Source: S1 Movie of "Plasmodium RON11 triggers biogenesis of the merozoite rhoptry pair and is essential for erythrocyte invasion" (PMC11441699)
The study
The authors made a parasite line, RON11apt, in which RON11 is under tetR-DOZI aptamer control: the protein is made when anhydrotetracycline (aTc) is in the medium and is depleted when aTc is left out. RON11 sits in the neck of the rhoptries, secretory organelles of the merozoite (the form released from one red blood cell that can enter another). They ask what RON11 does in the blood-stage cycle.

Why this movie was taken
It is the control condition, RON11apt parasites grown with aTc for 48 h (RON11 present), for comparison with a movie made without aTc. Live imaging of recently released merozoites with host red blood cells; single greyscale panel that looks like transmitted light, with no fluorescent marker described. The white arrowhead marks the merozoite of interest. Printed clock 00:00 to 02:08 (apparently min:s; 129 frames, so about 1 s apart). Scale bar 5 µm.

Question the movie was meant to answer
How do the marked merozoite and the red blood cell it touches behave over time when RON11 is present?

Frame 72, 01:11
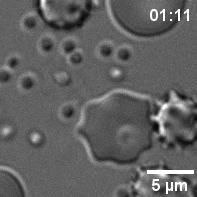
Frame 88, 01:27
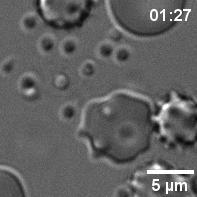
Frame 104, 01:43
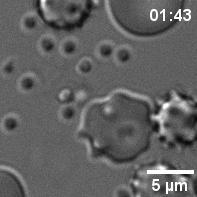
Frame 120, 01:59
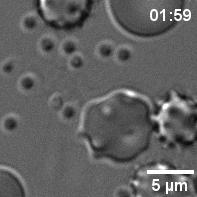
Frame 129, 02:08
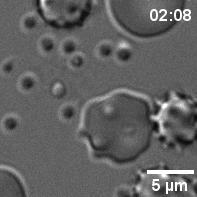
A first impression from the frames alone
The host outline and the parasite's appearance change together within a few seconds. Seen: at 01:53 (frame 114) the upper-left shoulder is still notched and the parasite site is a soft dark patch in a pale ring. By 01:57 (frame 118) the shoulder is nearly straight, the fold is shallower, and the parasite site has become a small dark spot beside a bright asymmetric streak. Settled merozoites on the glass keep their contrast, which argues against a global focus shift. Inference: one mechanical event may link them. The host membrane or skeleton could relax in a step rather than smoothly, turning or releasing the parasite in its vacuole, or the parasite could change shape and relieve tension. A local tilt of the host is the simplest alternative. The earlier notes describe both changes but do not treat them as one event.

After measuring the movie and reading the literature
Newly invaded parasite changes appearance within two seconds
In one filmed red blood cell, about 80 seconds after a malaria parasite entered, the parasite's image switched within one or two seconds while the cell's outline changed only slightly and slowly; the film cannot show whether the cell tilted or the parasite turned.

Two tests that the mechanism needs could not be run: depth imaging, and a second invaded cell. S2, the only other movie, contains no internalised parasite. Everything below rests on one event in one cell.

The first reader claimed that the host outline and the enclosed parasite change together as one step. The joint step is not confirmed. The parasite site does switch. Until frame 116 it is a soft dark core in a pale ring; it begins to alter at 117 and at 118 is a small dark spot above a bright streak. The upper arc of the ring loses about 14 grey levels in that one-second frame, against a prior scatter of 1.1, and the step exceeds all 30 earlier frames tested. Settled merozoites and other red cells show no step, so this is not a focus jump. It is not unique either: larger pattern changes occurred at this site in frames 68-81, around the onset of crenation.

The shoulder moves about 1.3 pixels, roughly 0.14 µm, over about 8 seconds, and a ramp fits at least as well as a step. Only the fold spot falls at 117 with the parasite, and its windowed test is weak (z 1.9). The cell is still crenated at the end.

A free merozoite meets the rim at 117 and has left by 121. I first thought that it might have nudged the cell. Counting contacts does not support this: only one of four episodes had a switch, and contact is so frequent that coincidence is expected.

I also weakened a second argument. At frame 73, as the host snapped into spicules, the site resembled its later state, but for one frame (step-specific correlation 0.70, then 0.24), with similar flickers at 77 and 81 when the outline had already snapped. These flickers suit a rocking cell or a turning parasite equally.

Slight tilt, height change or flexing of the host remains my first choice (about 50%), because faint changes appear elsewhere in the host at the same time. They are barely above blank variation, and host translation shows nothing. A parasite turning or slipping in its vacuole is close behind (about 33%). Membrane relaxation fits poorly. Amoeboid change is early: the published live average is 17.5 minutes.

The source paper does not report the event; Fig 3A and S3 Fig label or time only the known phases. The nearest paper, PMC8206130, already describes spinning in the vacuole before echinocytosis and leaves detachment open. What remains new is a single unexplained switch during echinocytosis.

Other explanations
1. Parasite or vacuole turns, slips or comes free: about 33%. For: much the largest change is at the parasite; it persists and the core keeps evolving to 129; the site flickered between appearances at 73-81; spinning in the vacuole after entry is published. Against: weak same-time changes elsewhere in the host; no depth data.
2. Stepwise membrane or skeleton relaxation moving the parasite (first reader): about 8%. For: shoulder drift starts around 118, fold spot drops at 117. Against: the drift is gradual, about 0.14 µm; the cell remains crenated at the end.
3. Onset of active parasite shape change: about 6%. For: the core evolves. Against: reported within 5 min in fixed samples and about 17.5 min on average live; this is about 80 s after entry.
4. Focus jump, drift, splice, or blur of the passing merozoite: about 3%. Against: controls flat and no duplicates; the switch outlasts the contact.

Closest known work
Nearest: PMC8206130 (opened). Same: parasite spins inside the vacuole after entry; vacuole detachment from the host membrane left as an open question. Differs: 3D fluorescence; spinning placed before echinocytosis. Left as new: one abrupt switch of appearance during established echinocytosis, cause unknown.
PMC12116788 (opened): amoeboid change live at 1 frame/s; minutes later, not tied to host outline in passages read.
PMC7644091 (opened): invasion phases timed by video; swirling before entry or after ejection.
PMC4687929 (opened): staged live imaging, nothing similar in passages found.
PMC6033891 (opened): no passage matched.
PMC11441699 (source): not reported.

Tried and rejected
Merozoite contact as trigger: 1 of 4 episodes, and contact is common. Frame 73 as a clear second instance: one frame, with similar flickers at 77 and 81. Radial outline and ridge traces jumped between the rim and bright spots, so vertical registration was used. Host translation: no step. One registration call failed on an argument and was rerun. The whole-movie raw step score is dominated by merozoites crossing before frame 42, but it does recover the visible host snap near 73. S2 interior steps come from passing or attached merozoites and cannot be a control.

